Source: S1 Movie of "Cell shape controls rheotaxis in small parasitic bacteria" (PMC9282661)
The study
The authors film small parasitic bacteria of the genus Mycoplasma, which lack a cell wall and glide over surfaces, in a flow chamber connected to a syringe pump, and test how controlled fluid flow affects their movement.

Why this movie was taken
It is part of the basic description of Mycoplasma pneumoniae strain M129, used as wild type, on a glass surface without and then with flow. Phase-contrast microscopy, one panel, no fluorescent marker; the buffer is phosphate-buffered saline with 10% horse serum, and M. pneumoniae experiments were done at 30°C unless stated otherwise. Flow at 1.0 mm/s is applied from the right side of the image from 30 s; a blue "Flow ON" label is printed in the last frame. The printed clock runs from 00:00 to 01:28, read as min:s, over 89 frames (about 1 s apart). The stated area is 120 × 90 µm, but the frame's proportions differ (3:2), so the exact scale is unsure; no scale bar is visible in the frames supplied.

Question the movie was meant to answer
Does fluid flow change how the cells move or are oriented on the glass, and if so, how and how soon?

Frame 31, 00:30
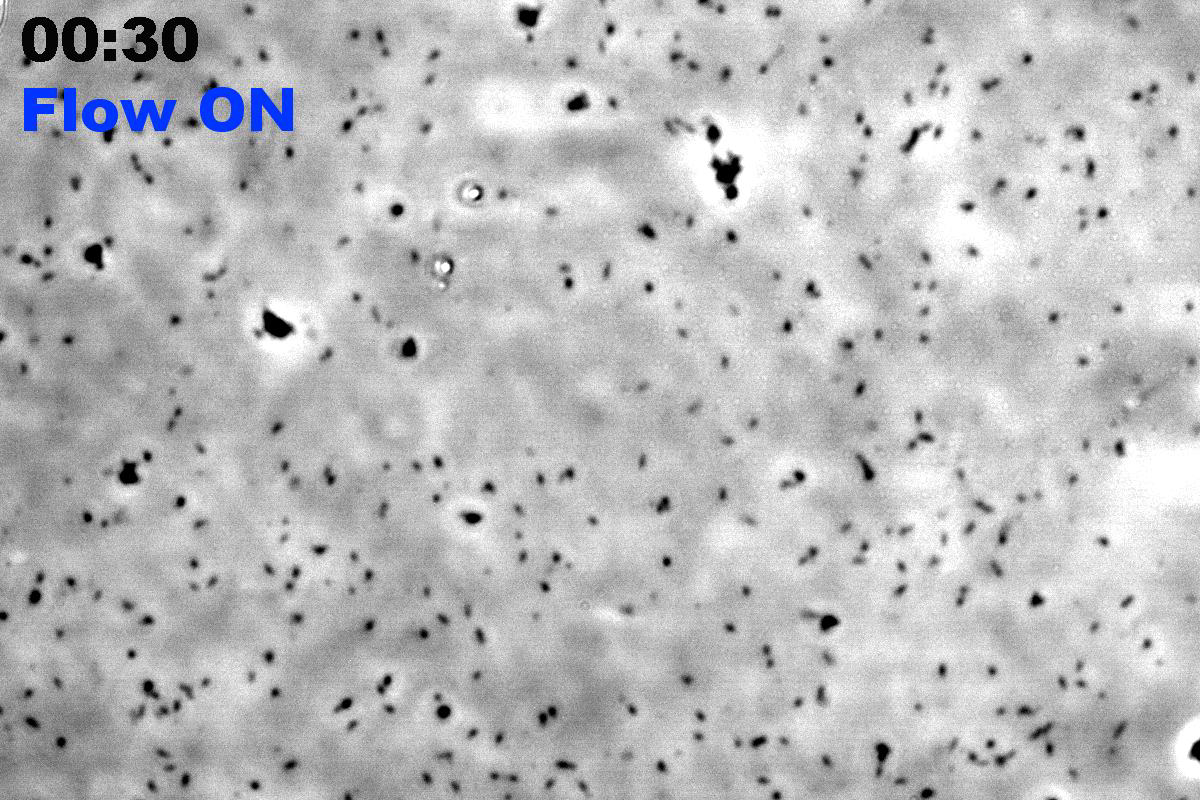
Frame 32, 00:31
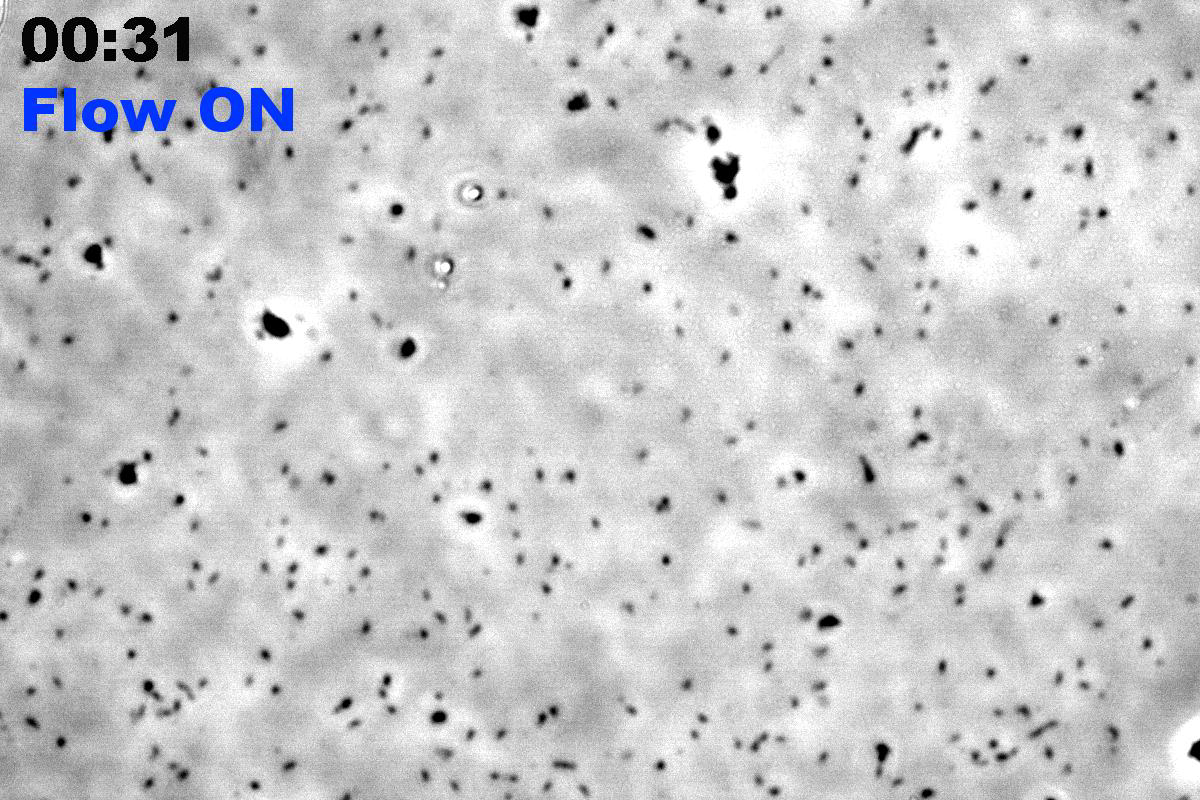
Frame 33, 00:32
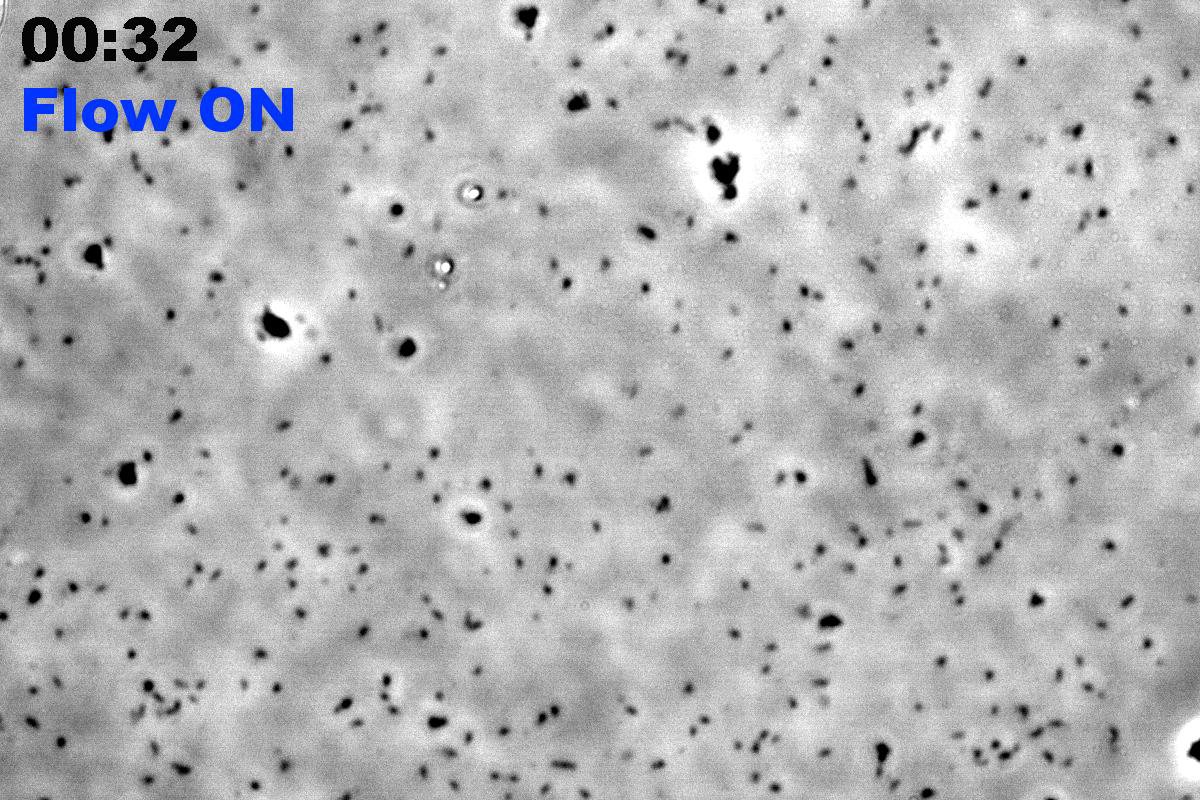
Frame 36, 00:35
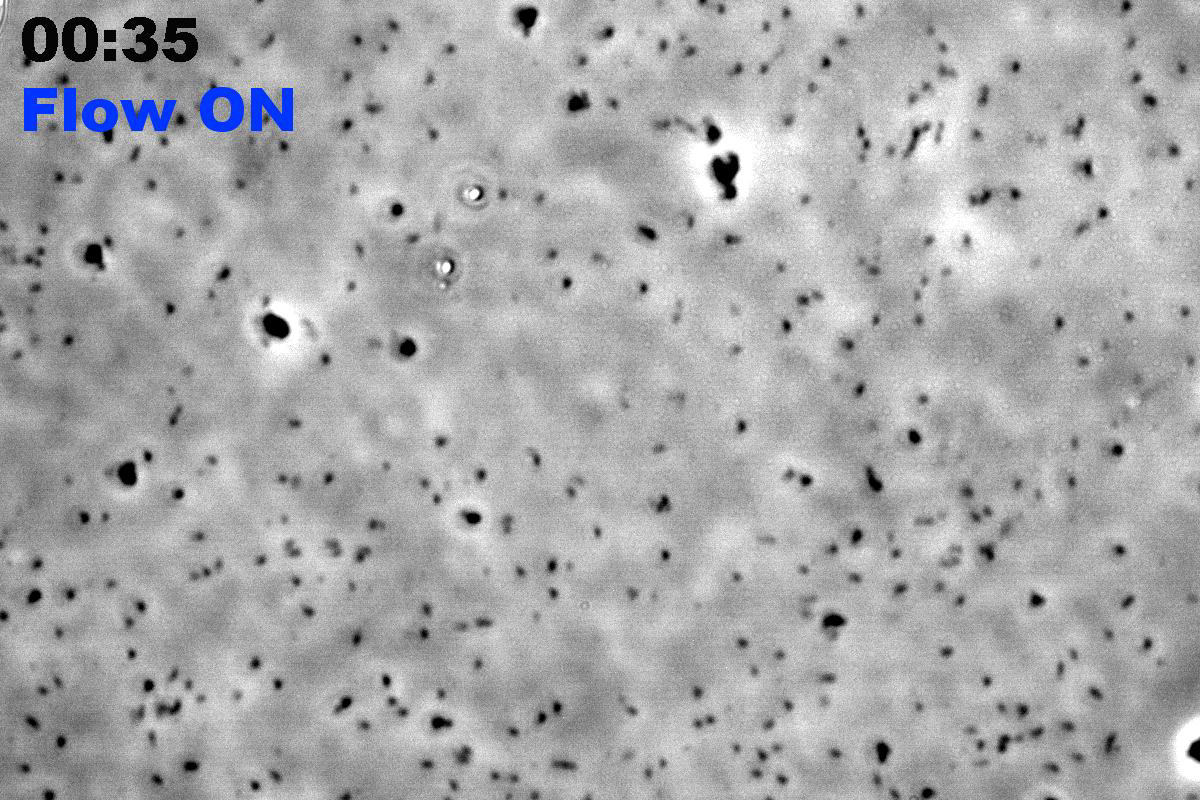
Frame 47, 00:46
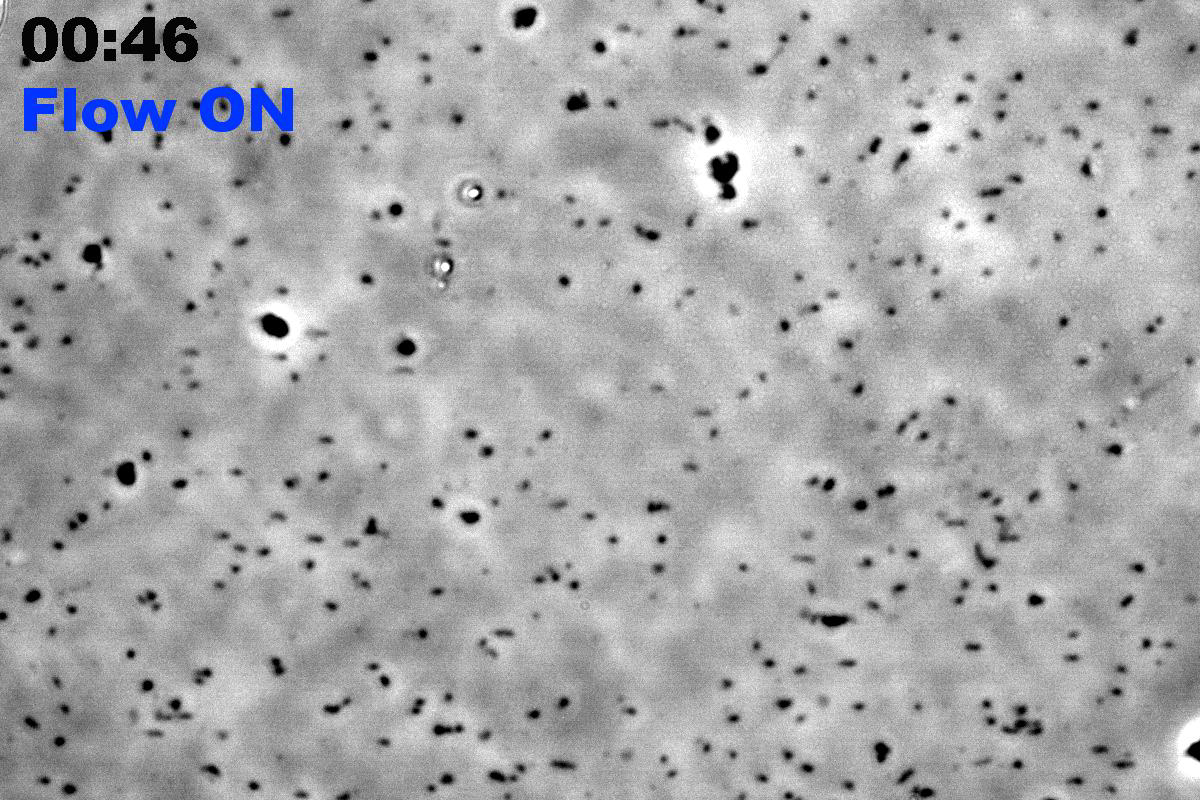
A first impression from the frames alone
Attached cells turn around and glide upstream as a population instead of being carried off. Frames, from my tracking: headings were mixed before flow. Over 00:35-00:46, 58 cells gained more than 1 µm upstream and 4 lost as much, if the stated width holds. All 17 followed cells with a downstream heading component turned, and there was no mass detachment. Established: drag alone can only push downstream, so the advance needs adhesin-driven gliding. Inference: drag swings the free rear around a gripping front pole. No flow sensing is needed, though the unresolved organelle leaves sensing open. This directed response is the movie's main result.

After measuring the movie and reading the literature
Gliding mycoplasmas turn and crawl against flow
When liquid starts to flow over them, most of the Mycoplasma pneumoniae cells that are actively gliding in this film turn into the stream within about ten seconds and crawl against it in nearly straight lines, which is what the source paper itself reports.

Two things could not be tested in these movies: which pole of the cell grips the glass, and whether any sensing pathway helps. The mechanism below is therefore partly inference and partly the source paper's evidence.

Mycoplasma pneumoniae glides with its attachment organelle in front, normally along curved paths. When flow starts, the gliding cells go upstream. Of 329 cells followed from 00:35 to 00:46, 122 gained more than 1 µm upstream, 13 lost as much, and 159 hardly moved. Before flow the counts were balanced (66:57 and 54:49). So the claim holds for the moving half rather than the whole population. Paths straightened from about 0.55 to 0.98 in net-to-path ratio. The field did not drift and cells were not swept off in numbers.

'All 17 downstream cells turned' is too strong. Here 35 of 40 still-moving cells were upstream ten seconds later, against 96 of 179 without flow, because these cells circle anyway. Staying turned is the effect.

Three measurements fit a passive weathervane. Turning at onset is proportional to heading error, and absent before flow. Downstream-facing cells are kept as often as upstream ones. Cells that stay in place shift their centre downstream at onset, 39 of 97 by more than a pixel against 1 of 97 upstream, with no such shift in four sham intervals. A pixel-sized shift could also include slipping or focus change.

Some results go the other way. Correction is several-fold weaker in steady state; 66 of 241 off-axis tracks show none, and 15 of 218 moving tracks went net downstream. In viscous medium (S3), cells shifted downstream for ten seconds after onset before the upstream bias appeared. Small biases appear in one no-flow window and one pre-flow window.

The upstream bias repeats in all four flow movies opened: strain FH, viscous medium, flow throughout, and M. mobile.

All of this is the source paper's headline. It cites this movie, gives over 80% of gliding cells, and plots paths, angles and motility classes. Its isolated organelles stay mostly random, and its Discussion describes the rear rotating about the organelle like a weathervane. The nearest other paper opened is on Thermus, where shear tilts pilus-anchored cells that then move upstream.

Verdict: real, correctly interpreted for the cells that move, and already reported. The non-correcting minority is the only residue, and it has simpler explanations.

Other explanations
1. Selective detachment of downstream-facing cells, <3%. Against: retention is equal or higher for downstream cells at onset, and detections do not fall.
2. Drift, defocus or image shift as the cause of upstream motion, <1%. Against: drift <=0.25 px, bias lasts 50 s. Defocus at frames 31-39 does blur the exact delay and may add to the body-axis and stationary-cell shifts.
3. Ordinary circling brings downstream cells round, insufficient alone, <2%. For: 126 of 205 control cells did so. Against: they do not stay (96 of 179 against 35 of 40).
4. Active flow sensing and steering as a contributor, about 8%. For: not excluded by these pixels. Against: onset turning has the form of a torque; the paper's isolated organelles stay mostly random and mycoplasmas lack two-component systems.
5. Arrival of upstream-moving cells, <1%. Against: the counts use only cells tracked through each window; track starts and ends are similar before and after.

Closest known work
PMC9282661 (source, opened): same movie, same observation, same mechanism; nothing of the finding is left as new.
PMC12393216 (Thermus, passages opened): attached cells tilted by shear move upstream about a gripping pole; uses type IV pili, and about 50% go up.
PMC6581867 (Caulobacter, passages opened): short pilus-driven walks against flow.
PMC3388212 (upstream twitching): not in the open collection; title only, from reference lists in checks.
The earlier M. mobile rheotaxis report is known only through the source's citation.
Left over: only my counts of stationary-cell shift and of non-correcting cells, which I did not find plotted.

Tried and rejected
Rejected as the whole cause: selective loss, drift and repeated frames, circling alone, new arrivals, linking distance.
Not kept: 'all 17 turned' (35 of 40 here) and 'whole population' (159 of 329 barely move).
Measurements against my reading: S3 at 36-46 s, 89 down and 19 up, bright spots not shifted, so drag, body swing or focus change, unresolved; S6 pre-flow window 7.5-9.5 s, vx 0.56±0.23, n=30; one S7 no-flow window 0.051±0.019 µm/s; weak steady-state correction; 15 of 218 net downstream movers. S5's first window is static and unused.

